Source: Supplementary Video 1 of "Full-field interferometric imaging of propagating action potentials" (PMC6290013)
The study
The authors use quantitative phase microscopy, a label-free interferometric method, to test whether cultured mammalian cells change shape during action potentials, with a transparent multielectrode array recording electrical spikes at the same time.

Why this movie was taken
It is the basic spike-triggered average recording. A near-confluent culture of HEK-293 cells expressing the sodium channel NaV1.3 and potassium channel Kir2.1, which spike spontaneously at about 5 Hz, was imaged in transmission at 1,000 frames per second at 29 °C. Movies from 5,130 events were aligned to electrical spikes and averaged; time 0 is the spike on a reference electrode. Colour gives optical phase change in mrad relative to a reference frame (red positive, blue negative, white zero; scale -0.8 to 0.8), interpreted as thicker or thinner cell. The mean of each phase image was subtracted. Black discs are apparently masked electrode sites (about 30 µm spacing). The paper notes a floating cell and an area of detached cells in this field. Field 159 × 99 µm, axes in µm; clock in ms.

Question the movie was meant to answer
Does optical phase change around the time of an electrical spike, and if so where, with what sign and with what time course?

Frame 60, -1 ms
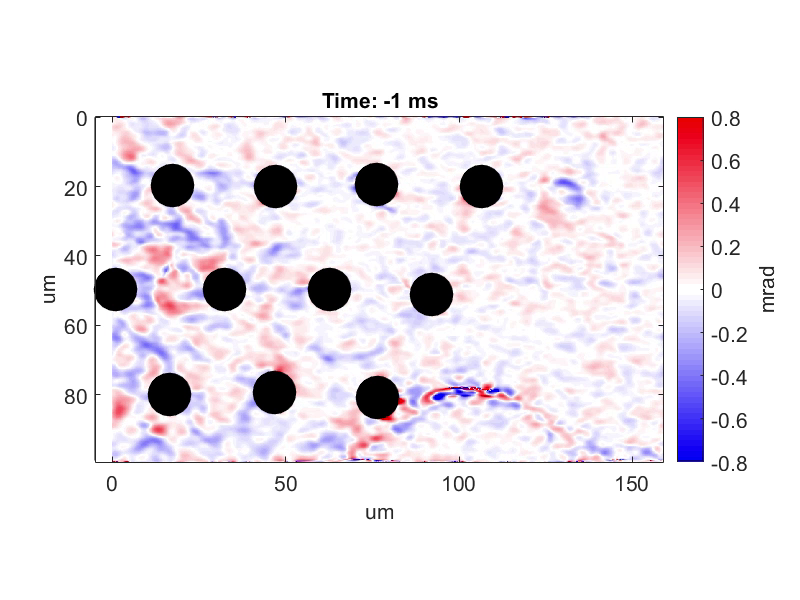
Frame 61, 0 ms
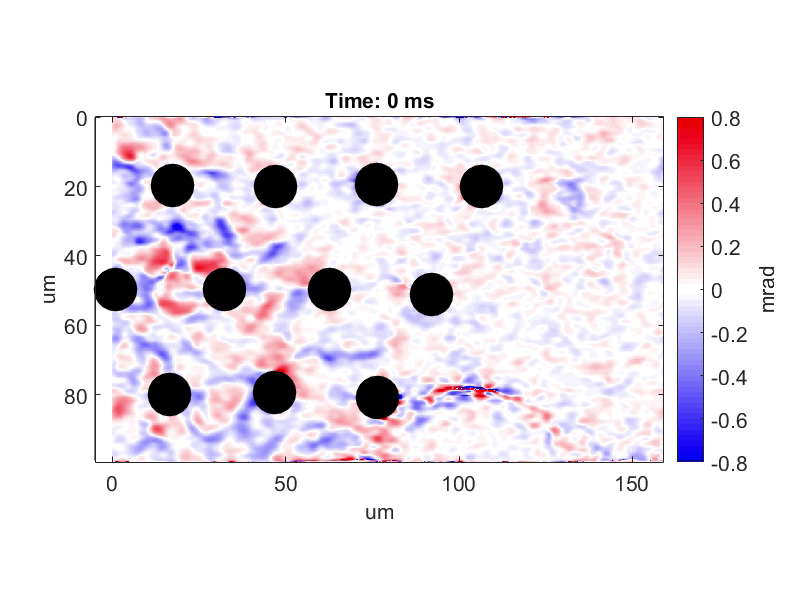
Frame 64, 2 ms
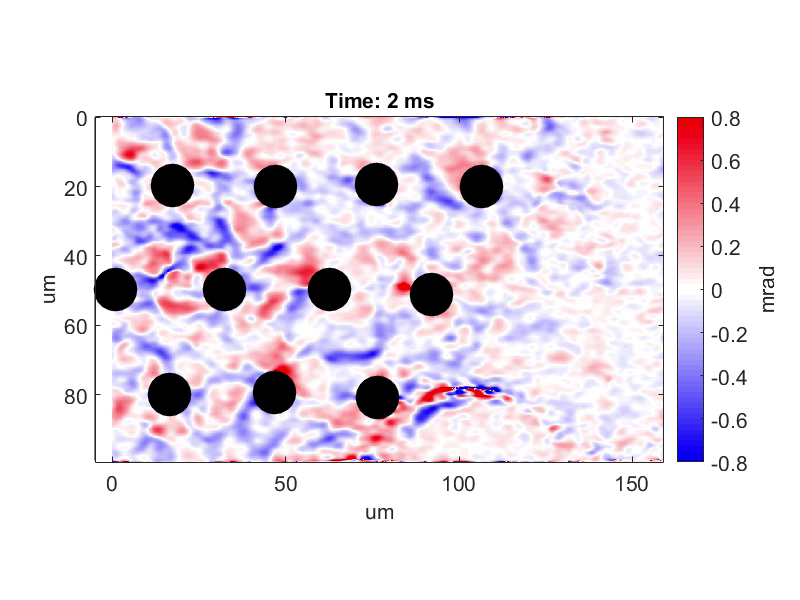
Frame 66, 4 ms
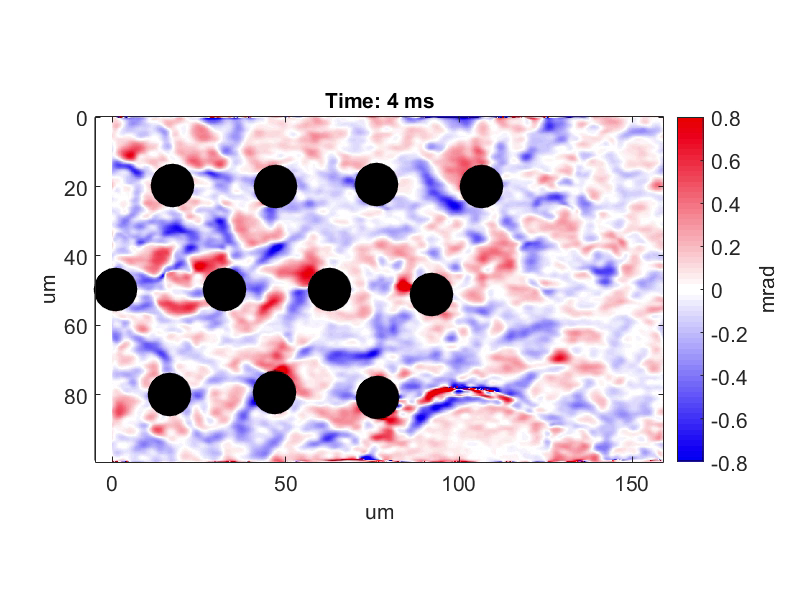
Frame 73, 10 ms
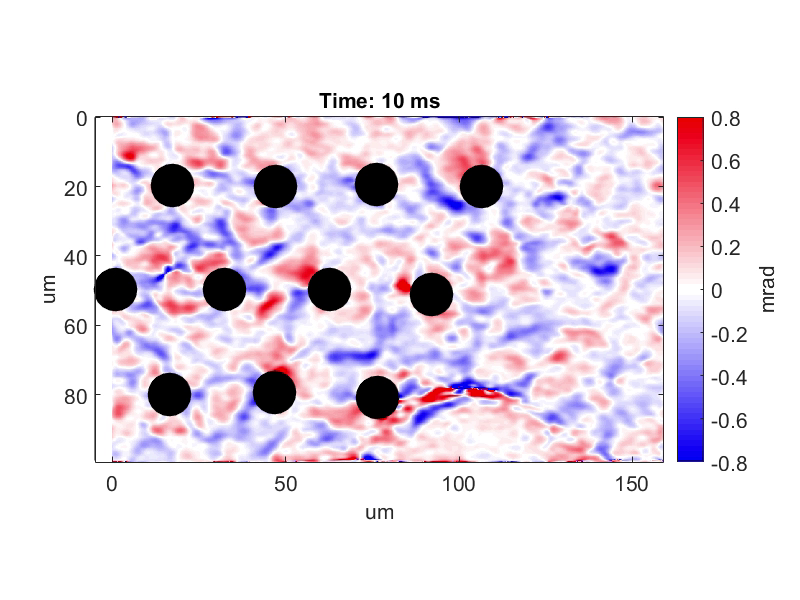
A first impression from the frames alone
A nanometre-scale shape change crosses the sheet as a wave. Seen: cell-scale thick and thin regions emerge from noise around the leftmost electrodes from about -3 to -1 ms. They reach the middle electrodes at 0 ms, the last top-row electrode at 2 ms and the far side by 3 to 4 ms, an apparent speed near 30 µm per ms. Established: sheets of NaV1.3/Kir2.1 HEK cells carry voltage waves of about 2 cm/s at room temperature (PMC3877367). Inference: the phase onset follows the local depolarization, so label-free phase could map activation without dyes. Time 0 is one reference electrode, so cells upstream of it can deform before time 0 without deformation preceding voltage locally.

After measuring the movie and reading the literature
Known electrical wave seen as shape-change wave
In one averaged recording, the tiny optical change that accompanies each electrical spike sweeps across the cell sheet at about 29 micrometres per millisecond, which the source paper already reports and plots (27 mm/s).

These human kidney cells carry a sodium and a potassium channel that let a confluent sheet spike together. The reader saw the spike-linked optical change cross the sheet from left to right between about -3 and 4 ms, near 30 µm per ms, and took it to follow the electrical wave. The observation holds, the reading fits, and the source paper already states it.

What could not be tested comes first. The movie holds no voltage, so the comparison with spike time at each electrode cannot be made; it was possible at one site of eleven. It is one average of 5,130 events in one field, and Video 2 is too small to resolve a wave.

I converted colours to phase and dropped repeated frames. Each 10 µm tile was scaled to its own plateau, so a strong tile could not look early just by crossing a threshold. A plane fits 99 of 111 tiles with R2 0.905 and 28.9 µm/ms (26.9-31.1). Of these, 92 of 99 lie within 1 ms of it, and onset grows with distance in all 10 rows. The second averaged spike gives 28.8, less tightly (R2 0.63).

The reader's refutation, simultaneous onsets once scaled to amplitude, is not met: onset is nearly unrelated to amplitude (r = -0.17), and a simulated simultaneous response gives almost no gradient.

Why does the left edge change before time zero? The reference electrode sits near x 62, y 50 µm, where the fitted half-rise is 0.1 ms. Cells to its left are upstream; nothing shows deformation ahead of local voltage.

Some measurements are less tidy. Speed differs between halves, from 24 to 34 µm/ms. Thickening and thinning pixels differ by 0.7 ms in one band. The floating cell and, weakly, the detached patch also step after the spike, so they are imperfect controls. These do not remove the gradient, but they argue against quoting one exact speed.

The paper says the wavefront crossed the field in about 6 ms, at 27 mm/s, shows it in Fig. 1a, matches the optical derivative to the spike at the reference electrode, and corrects for local delays. Label-free imaging of activity is its conclusion. Voltage-dye imaging of these cells found waves of typically 2 cm/s. The uneven speed may be unreported, but averaging or curvature could produce it, so I give it little weight.

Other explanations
1. Display-threshold illusion. For: strong signals at upper left. Against: amplitude-scaled onsets keep the gradient, r with amplitude -0.17. Under 2%.
2. Artefact of subtracting each image's mean. For: it was done. Against: tile means were removed and a uniform offset cannot create a graded delay. Under 1%.
3. Mechanical wave or motion set off elsewhere rather than local excitation. For: floating and detached areas also step after the spike. Against: the optical derivative matches the electrode spike at the reference site (Fig. 1c) and the speed matches the known voltage wave. About 4%; a minor contribution cannot be excluded.
4. Averaging of variable waves. For: one reference trigger, and speed differs between halves. Against: same speed at both averaged spikes. It may bias the speed but does not explain away the gradient.

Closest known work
PMC6290013 (opened): same movie, same wave, same interpretation, 27 mm/s. Left as new: only the tile-by-tile fit, amplitude test and null, which confirm it.
PMC3877367 (opened, passages): same cell type, voltage-dye waves typically 2 cm/s, voltage rise near 3 ms; differs in using dye, not phase.
Four searches in all returned no closer label-free wave paper; the search is limited to titles and abstracts of open papers.

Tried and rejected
Threshold illusion (amplitude scaling and split), sign-specific timing, mean-subtraction artefact, simultaneous-event null, repeated frames, and dependence on the noise cut (all 111 tiles give the same speed). Floating cell and detached edge were left out of the fit; both show some change after the spike, not pursued. Video 2 as a repeat: too small a field to decide.

